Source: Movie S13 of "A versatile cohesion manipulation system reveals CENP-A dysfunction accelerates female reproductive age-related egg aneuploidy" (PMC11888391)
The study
The authors made knock-in mice in which the meiotic cohesin subunit REC8 carries an FKBP12(F36V)-mClover3 tag, so that it can be targeted for degradation with the drug dTAG-13. In eggs from young females they combine this with TRIM-Away, an antibody-based protein degradation method, to study chromatid behaviour.

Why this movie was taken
It is the double control of the experiment testing the centromeric protein CENP-A. A live, metaphase II-arrested REC8-FKBP12(F36V)-mClover3 mouse egg expressing TRIM21 was treated with DMSO (control for dTAG-13) and injected with control rabbit IgG (control for the CENP-A antibody). Single panel, one channel: chromatids labelled with H2B-mScarlet (grey). Confocal z-stacks covered about 40 µm in 1.5 µm steps, every 6 min; how the stacks are displayed is not stated. The printed clock runs from 6 to 240 min in the usable frames; 0 min is the start of imaging, not of treatment. Scale bar 10 µm.

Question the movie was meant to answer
How are the chromatids arranged in a control egg, and does their arrangement change over the imaging period?

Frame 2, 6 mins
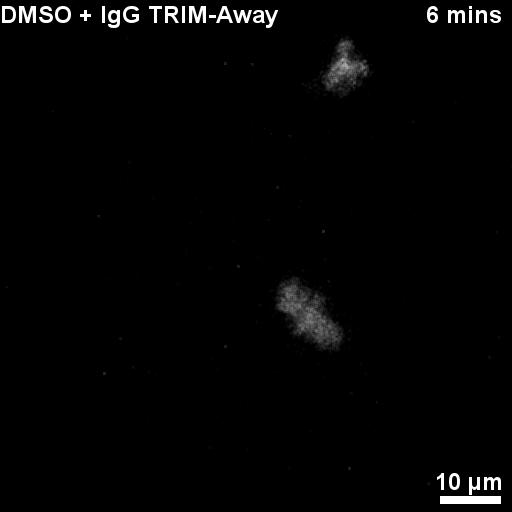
The egg is held at metaphase II, with its chromatids gathered into a plate. A mouse egg at this stage normally has 20 chromosomes, each a pair of sister chromatids joined near the centromere by REC8 cohesin. Kinetochores, built on CENP-A chromatin, attach the sisters to microtubules from opposite spindle poles, and cohesin resists the pull, so the pairs balance at the equator. From other work, EMI2 keeps APC/C inhibited until fertilisation (PMC11811201), so separase stays off and REC8 is not cleaved.

The experiment asks how chromatids behave when cohesin, CENP-A or both are removed. Here neither should be lost: DMSO leaves tagged REC8 in place, and TRIM21 meets control IgG that should have no target in the egg. Scattering would therefore need another cause, such as handling, imaging, failed arrest or background cohesion loss; in earlier work 2 of 20 young control eggs already held separated chromatids (PMC9858517).

At 6 min, H2B-mScarlet marks one compact bar about 14 µm long and 5–6 µm wide, as expected for a plate seen roughly edge-on, with no clearly detached chromatids. Individual sisters are not resolved, so alignment is only indirect evidence of cohesion: separated sisters can also stay near the equator (PMC9858517). The irregular second mass, about 40 µm away, is probably first polar body chromatin, although neither the egg's outline nor its spindle is labelled to confirm this.

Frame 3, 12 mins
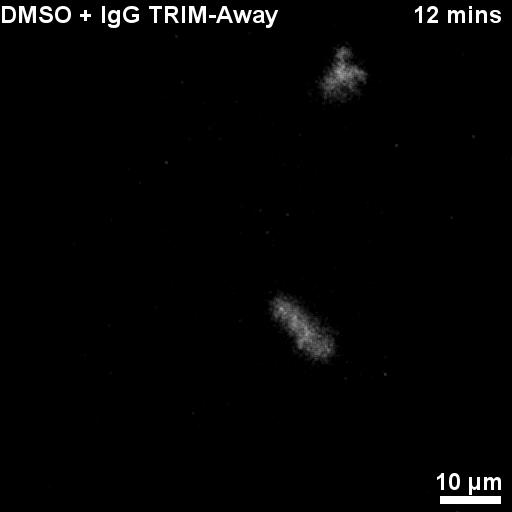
The egg stays arrested, and its chromatids remain together as a single plate. H2B-mScarlet still marks one bar about 14 µm long, with the same orientation and no detached chromatids, so there is no sign of anaphase or of sisters coming apart over these 6 min.

The plate looks slightly slimmer and more even. Chromosomes may have made small adjustments around the equator, since kinetochore microtubules keep growing and shrinking during arrest, but a slight tilt of the plate would look the same, and one interval cannot separate the two.

The plate has moved about 2.5 µm as a unit, and the probable polar body chromatin has moved about 1 µm in roughly the same direction. Much of this is therefore probably the whole egg drifting or turning a little. With no spindle or cortex label, the remainder cannot be assigned to spindle movement.

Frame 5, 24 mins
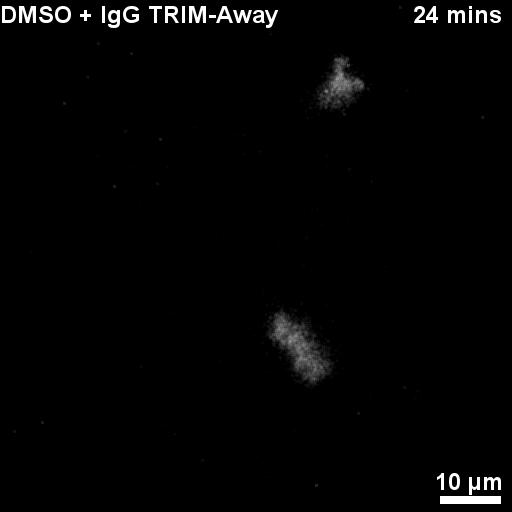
The egg remains in metaphase II arrest with its chromatids held in one plate. H2B-mScarlet still marks a continuous bar of similar length with no detached chromatids. The plate widens only slightly after 12 min, from about 4.3 to 4.9 µm, and stays a little narrower than at 6 min. This could mean chromosomes sitting slightly closer to the equator or a plate turned more edge-on.

Between 18 and 24 min, the plate shifts about 3 µm and the probable polar body chromatin just over 1 µm the same way, so drift of the egg can explain part of the movement. The plate travels further, however, and the gap widens by 1–2 µm. Its axis turns by only about 5° from 12 to 24 min, while the polar body mass keeps its three-lobed outline. The rest of the movement could be the spindle shifting beneath the cortex, where actin normally holds it (PMC8448345), or the egg rolling in depth. Either would carry the chromatids together, as intact cohesion and kinetochore attachments predict.

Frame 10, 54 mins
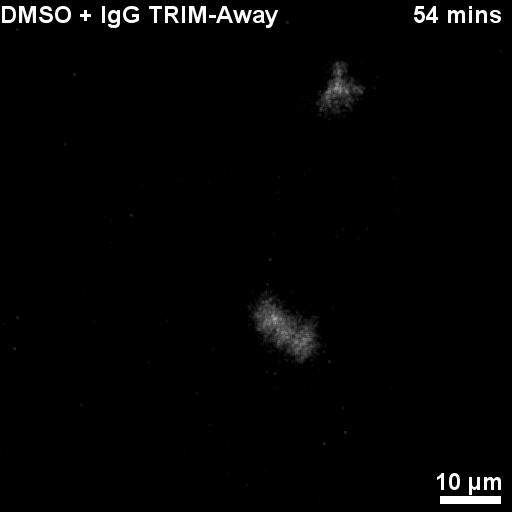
The egg stays in metaphase II arrest, and its chromatids still behave as one plate. H2B-mScarlet marks a continuous mass throughout, with no detached chromatids and no split into two sets. Nothing here suggests separase activation or loss of cohesion, though individual sisters remain unresolved.

The plate moves about 4 µm between 24 and 54 min, mainly in steps at 24–36 and 42–48 min. The probable polar body chromatin shifts by less than 1 µm, and the gap between them narrows by about 3 µm. Sideways drift of the whole egg, which could account for part of the earlier movement, cannot explain this. Spindle movement within the egg or rolling in depth could. The plate's axis rocks back and forth by about 8° until 36 min, then turns about 15° one way by 54 min, so the spindle or egg also rotates, although the plate's changing outline adds to the measured turn.

At 54 min the plate looks bent, one end bulging toward the polar body side. Chromosomes there may have shifted off the equator, or a tilted disc may be showing its face; a single time point cannot decide.

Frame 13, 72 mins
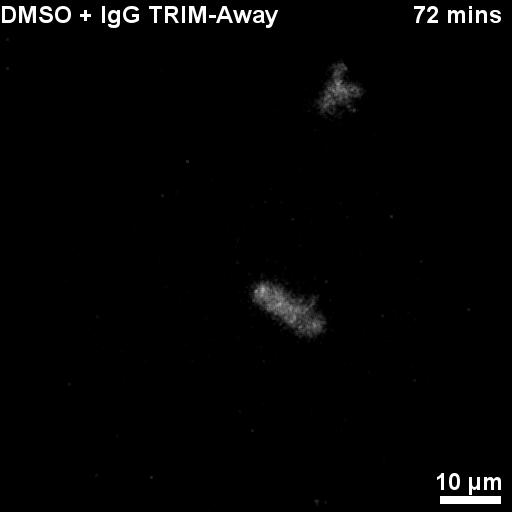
The egg keeps its metaphase II arrest, and the chromatids stay together as one plate. H2B-mScarlet shows no division into two sets and no detached chromatids, which argues against anaphase; sister cohesion itself cannot be judged from alignment alone.

The bend seen at 54 min softens by 66 min, and at 72 min the plate is straighter and slimmer, still about 14 µm long. A small spur remains at the same end, on the polar body side, still joined to the plate. It could be a chromosome arm projecting from the equator or a chromosome slightly off it. The straightening could mean chromosomes re-centred, as balanced pull on paired sisters would allow, but a disc turning more edge-on would look similar.

The plate moves nearly 4 µm, almost all toward the probable polar body chromatin and mostly before 66 min, and turns by roughly 12° between 60 and 72 min, while the other mass stays put. The narrowing gap again rules out sideways drift. Spindle movement and rolling in depth both remain possible.

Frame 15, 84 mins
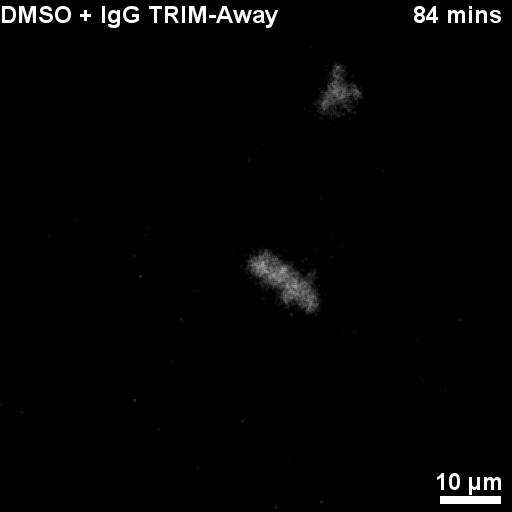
The egg remains in metaphase II arrest, with its chromatids in one plate that now makes its fastest shift over a single 6 min interval so far. The plate moves about 4.5 µm toward the probable polar body chromatin, nearly 4 µm of it between 78 and 84 min, while that chromatin stays nearly still, so again this is not sideways drift of the whole egg. H2B-mScarlet still marks a continuous bar about 14 µm long, turned by only a few degrees. Whether the spindle slides within the egg or the egg rolls, the chromatids travel together, as expected if paired sisters stay attached to both poles.

The spur persists at 78 min and looks shorter at 84 min, when a low bulge appears on the opposite side near the same end. The spur's persistence makes noise unlikely. Probably arms project from the equator, or a chromosome there oscillates slightly; two bulges on a joined plate are not sister separation, and nothing has detached.

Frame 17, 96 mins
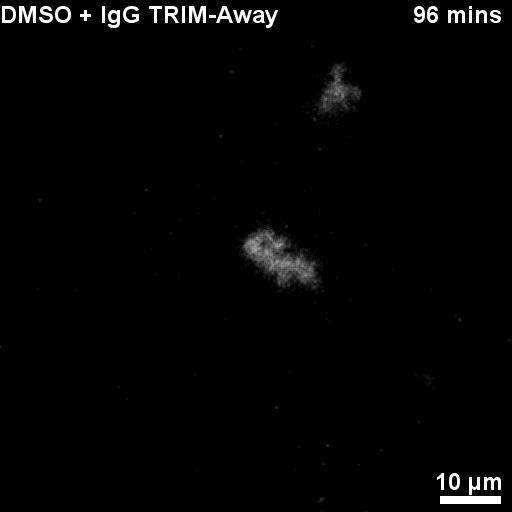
The egg stays arrested with its chromatids in one mass, but they now look less tightly aligned. H2B-mScarlet still marks a connected body about 14 µm long. The end away from the earlier spur broadens at 90 min, and at 96 min it shows a dim centre with a brighter rim, next to a notch on the polar body side. Chromosomes in a metaphase II plate can form a ring when seen along the spindle axis, so the plate may be tilting to expose part of its face. Looped arms or a few chromosomes off the equator could look similar. The lobes stay joined, so this is not anaphase or scattering.

The plate moves another 4 µm at an even pace, about 2 µm in each 6 min interval and roughly half the speed of the preceding shift, and turns by only about 5°. This narrows the gap to the probable polar body chromatin to about 29 µm. That chromatin barely changes position or outline, which makes rolling of the whole egg less likely and favours spindle movement, unless the polar body is free to stay behind.

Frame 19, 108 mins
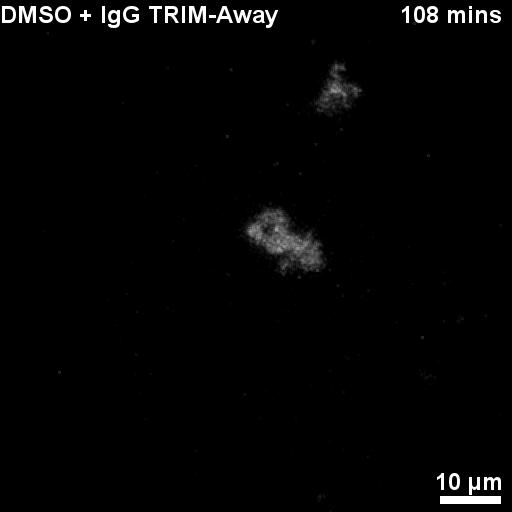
The egg remains in metaphase II arrest, but its chromosomes are spreading into a looser, less even plate. H2B-mScarlet still marks one joined mass about 14 µm long, now about 8 µm across at its broader end. The dim centre seen there at 96 min persists through 108 min, when a nearly complete rim surrounds it, so it is a real gap in the chromatin. Because the gap occupies only one end, simple tilting of a ring-shaped plate explains it less well than I suggested; a warped plate, or chromosomes there sitting off the equator, also fits.

At 102 min, a knob and two short prongs project from opposite faces. By 108 min the knob has merged into the rim and one faint prong remains, probably chromosome arms or small oscillations. No chromatids detach and no two sets separate, so neither anaphase nor scattering is evident.

The plate moves another 3 µm toward the stationary probable polar body chromatin, mostly after 102 min, again favouring spindle movement without excluding rolling.

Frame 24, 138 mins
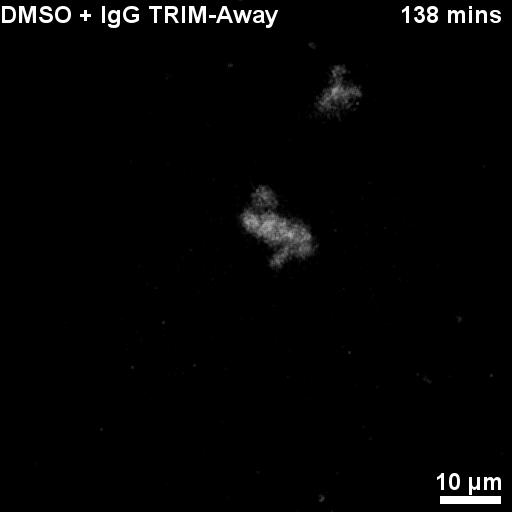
The egg keeps most chromatids in a metaphase plate, but a few now sit off the equator on both sides. H2B-mScarlet still marks a main bar about 14 µm long. On the polar body side, a rounded knob stands out at 114 min, joins the plate as a broad finger at 126 min, then is almost separate at 132 min. At 138 min a dim bridge still barely links it to the plate; it is about 3.3 µm across and 4 µm off the axis. On the opposite face, a prong lengthens after 120 min, ending about 5 µm from the plate's axis. My reading of these projections as arms or small oscillations now looks too mild, and the earlier gap probably lay between plate and displaced chromatin.

Uneven kinetochore pull could displace whole chromosomes; in other mouse eggs over 20% of metaphase II attachments are merotelic or lateral (PMC6680117). Locally lost cohesion could instead free single sisters, and this label cannot distinguish them. Handling, light exposure or imperfect cohesion by tagged REC8 could contribute. The persisting bar argues against anaphase or widespread scattering.

The plate's approach to the probable polar body chromatin pauses until 132 min, then resumes by about 2 µm at 138 min, while its axis tilts and swings back.

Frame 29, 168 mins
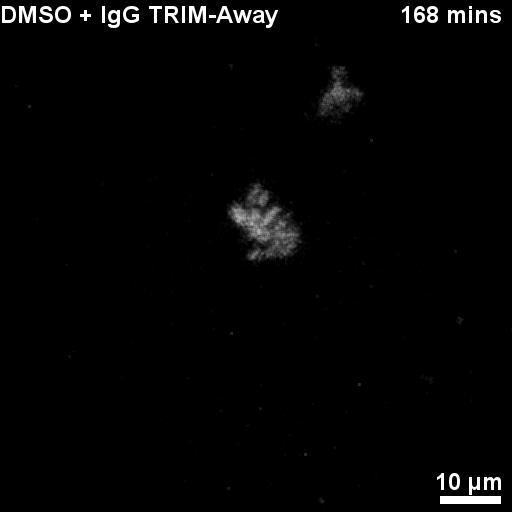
The egg still shows no anaphase, but its metaphase plate is loosening further. The H2B-mScarlet body keeps a length of about 13–14 µm but broadens from a bar about 5 µm wide at 138 min, with knob and prong beside it, to a mass roughly 8–9 µm across. Its peak signal holds and its total signal rises slightly, so the widening is not simply the same signal thinned out; fresh tagged histone could still be loading, or a tilting plate could show more of its face.

The polar-body-side knob merges by 144 min, helps form a rim around a dim centre at 150 min, and stands out again from 162 min. On the opposite face, the prong is drawn in by 150 min and projects again by 162 min. This reversal suggests chromosomes swinging about the equator on their microtubules, so my 138 min reading of lasting displacement was too static. It does not show that they are still paired: single sisters also realign in control eggs with reduced cohesion (PMC9858517).

Short rods now cross the plate, roughly along the expected spindle axis. They are probably individual chromosomes or arms stretched by opposing pulls, though separated sisters would look similar. The plate's approach to the probable polar body chromatin has stopped.

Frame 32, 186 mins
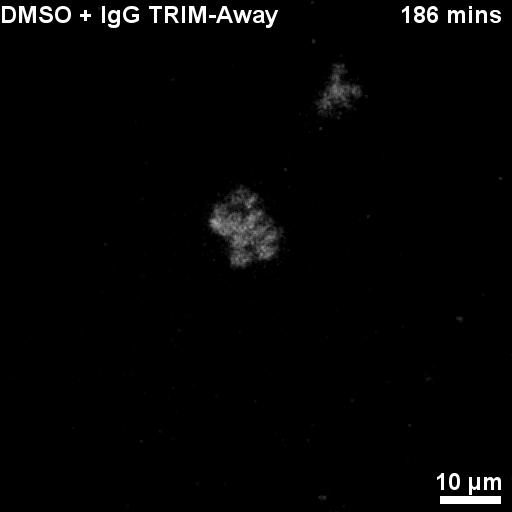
The egg still shows no anaphase, but its metaphase plate has loosened into a broad, rounded cluster. A dense H2B-mScarlet bar is recognisable at 174 min. By 186 min it has blended into a mass roughly 12–13 µm by 9–10 µm. Peak signal falls by about a fifth while total signal stays within a few percent, so the chromatin in view has spread rather than bleached.

The polar-body-side knob, joined by a thin bridge at 174 min, merges by 180 min and helps close a rim around a dim gap by 186 min, as it did at 150 min. This repetition supports chromosomes, or possibly loose sisters, moving back and forth about the equator. The opposite prong, almost separate at 180 min, becomes a blunt lobe joined to the mass. No two sets separate and nothing drifts free, though sister cohesion cannot be judged.

Between 180 and 186 min, the cluster shifts about 3 µm, widening its gap to the nearly stationary probable polar body chromatin, so its earlier approach has partly reversed. The spindle may be moving back or tilting; tilting would also expose more of the plate's face and could account for part of the broadening.

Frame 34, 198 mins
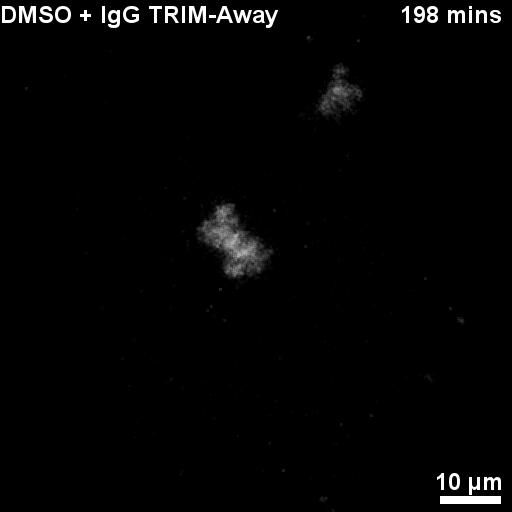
The egg stays in metaphase II arrest, and its chromosomes gather back into a narrower plate. H2B-mScarlet changes from the broad cluster at 186 min to an elongated mass about 13 µm long and 7 µm across its widest parts. The dim gap is gone by 192 min. At 198 min a dense central band links two broader ends across a narrow waist, probably because chromosomes near the ends still sit off the equator. This is not a clear split into two sets, and nothing has detached.

This reversal corrects my picture of steady loosening. Attached chromosomes may have been pulled back toward the equator, or the plate may have tilted more edge-on; both may contribute. Either fits sisters that still resist opposing pulls, without proving every pair intact.

The mass retreats nearly another 3 µm from the nearly stationary probable polar body chromatin, about 2 µm before 192 min and 1 µm after, so the retreat that began at 180–186 min is slowing. That continued reversal favours spindle movement within the egg, though rolling remains possible.

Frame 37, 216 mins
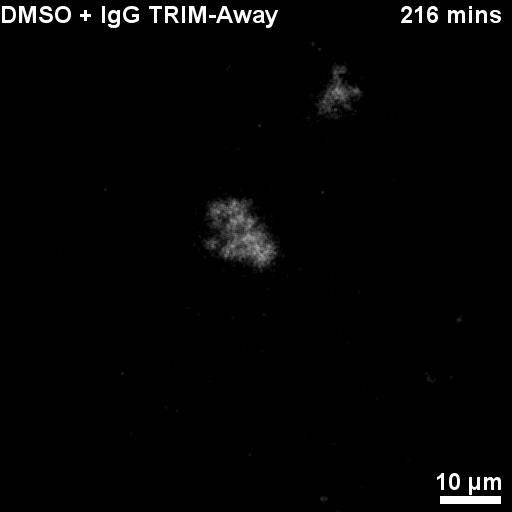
The egg remains in metaphase II arrest, and its chromosomes pass through another cycle of tightening and spreading. H2B-mScarlet forms a dense bar about 13 µm long and 6 µm wide at 204 min, then a mass about 9 µm across by 210–216 min. A lobe projects from the face away from the probable polar body at 210 min and stands out more at 216 min, beside a dim notch, but stays joined.

The compact plate returned within 18 min of the rounded cluster at 186 min, so the loosening is reversible. This fits attached chromosomes oscillating about the equator, or a warped plate rocking between edge-on and tilted views; the lobe suggests at least some real displacement. No two sets separate, which argues against anaphase, though a few loose sisters could be hidden.

The retreat from the polar body chromatin stops, and the plate moves back nearly 2 µm, mostly after 210 min. Movement in both directions suggests a wandering spindle rather than steady migration, with rolling still possible.

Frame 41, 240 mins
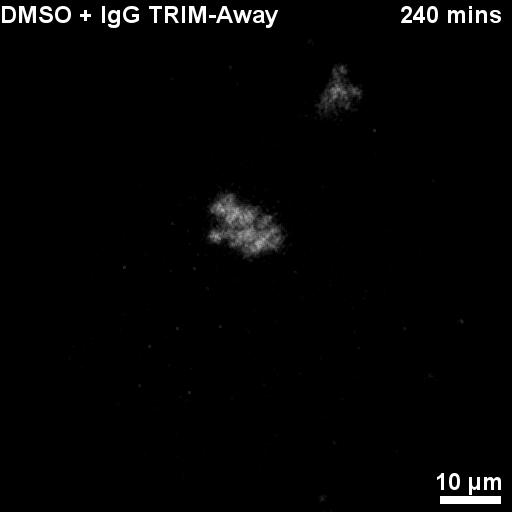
The egg holds its metaphase II arrest to the end of the usable frames, but one small chromatin body now leaves the plate and comes back. The lobe opposite the polar body side is set off by a dim gap by 222 min. At 228 min H2B-mScarlet marks it as a separate body about 3 µm across, roughly 5 µm from the plate's axis, beyond a dark gap. It is still separate at 234 min, then touches the plate again at 240 min, still about 4 µm off the axis.

Its size would suit one chromosome or one freed sister. A kinetochore-attached chromosome could swing off the equator and back, but so can an unpaired sister: in control eggs with REC8 partly degraded, about 62% of misaligned chromatids returned within 3 h (PMC9858517). The return shows that something, probably microtubule attachment, can bring the body back, and leaves its cohesion open.

A ring at the same end at 234 min fills in by 240 min. The plate shifts another 1–2 µm, bringing it about 1 µm closer to the probable polar body chromatin. Over four hours, this control shows a mobile, sometimes ragged plate, with no anaphase or widespread scattering.

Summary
In a metaphase II egg, sister chromatids joined by REC8 cohesin attach to opposite spindle poles, and cohesin resists the pull so that chromosomes balance at the equator. Known APC/C inhibition by EMI2 (PMC11811201) keeps separase off until fertilisation. This control egg, in which REC8 and CENP-A should both remain, showed no anaphase over 6–240 min. H2B-mScarlet marked a compact plate about 14 µm long until 54 min, when it first bent. Small projections appeared from 72 min and a gap at one end from 96–108 min. Chromatin then moved off the equator on both sides (114–138 min), one knob almost separating at 132–138 min. The plate spread into a rounded cluster by 186 min, narrowed by 204 min and spread again by 210–216 min. Oscillating attached chromosomes, plate tilting or both could produce this cycle. At 228–234 min one small body stood apart; at 240 min it touched a plate still broader and more ragged than at the start. Meanwhile, the plate travelled toward the probable polar body chromatin, mainly at 54–108 min, and partly retreated at 180–198 min.

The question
The chromatids are arranged mainly as one metaphase plate, and that arrangement changes without scattering widely or dividing into two sets. The 6 and 54 min frames show the compact plate, though bent at 54 min; 108 min shows the gap at one end, 186 min the broad cluster, 204 min the renewed compact bar, 228 min the separate body and 240 min the ragged final plate. The movie answers the question partly. Overall arrangement is clear, but individual sisters, kinetochores and spindle poles are not visible, and tilt is mixed with real rearrangement. A single plate does not prove cohesion: in young eggs with REC8 partly degraded, most single chromatids stayed near the equator (PMC9858517), and the study's dTAG-13-treated, IgG-injected egg also kept one main mass. One egg cannot show how typical this is or whether REC8 and CENP-A remained.

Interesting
1. The plate moved roughly 15 µm between 54 and 108 min while the probable polar body chromatin moved less than 1 µm. The spindle may migrate within the egg, or the egg may roll beneath a stationary polar body. I am confident of the displacement, not its cause. Labelling microtubules and cortex, then tracking in 3D with and without actin inhibition, would test this.

2. The plate loosened and tightened reversibly (186–216 min). Attached chromosomes may oscillate, or a warped plate may rock. Moderately sure some displacement is real. Kinetochore and pole labels, with faster 3D imaging, would separate these.

3. A small body left the plate by 228 min and touched it again at 240 min. It could be a whole chromosome or a freed sister, and its return does not decide, because single sisters also realign (PMC9858517). Another DMSO-treated egg of this study, without IgG TRIM-Away, also had a small body leave the plate, for about 40 min, and return, so IgG TRIM-Away is not needed for such excursions; imperfect tagged REC8, handling or light exposure remain possible. Counting its centromeres, and comparing untagged, uninjected and less-illuminated eggs, would test this.

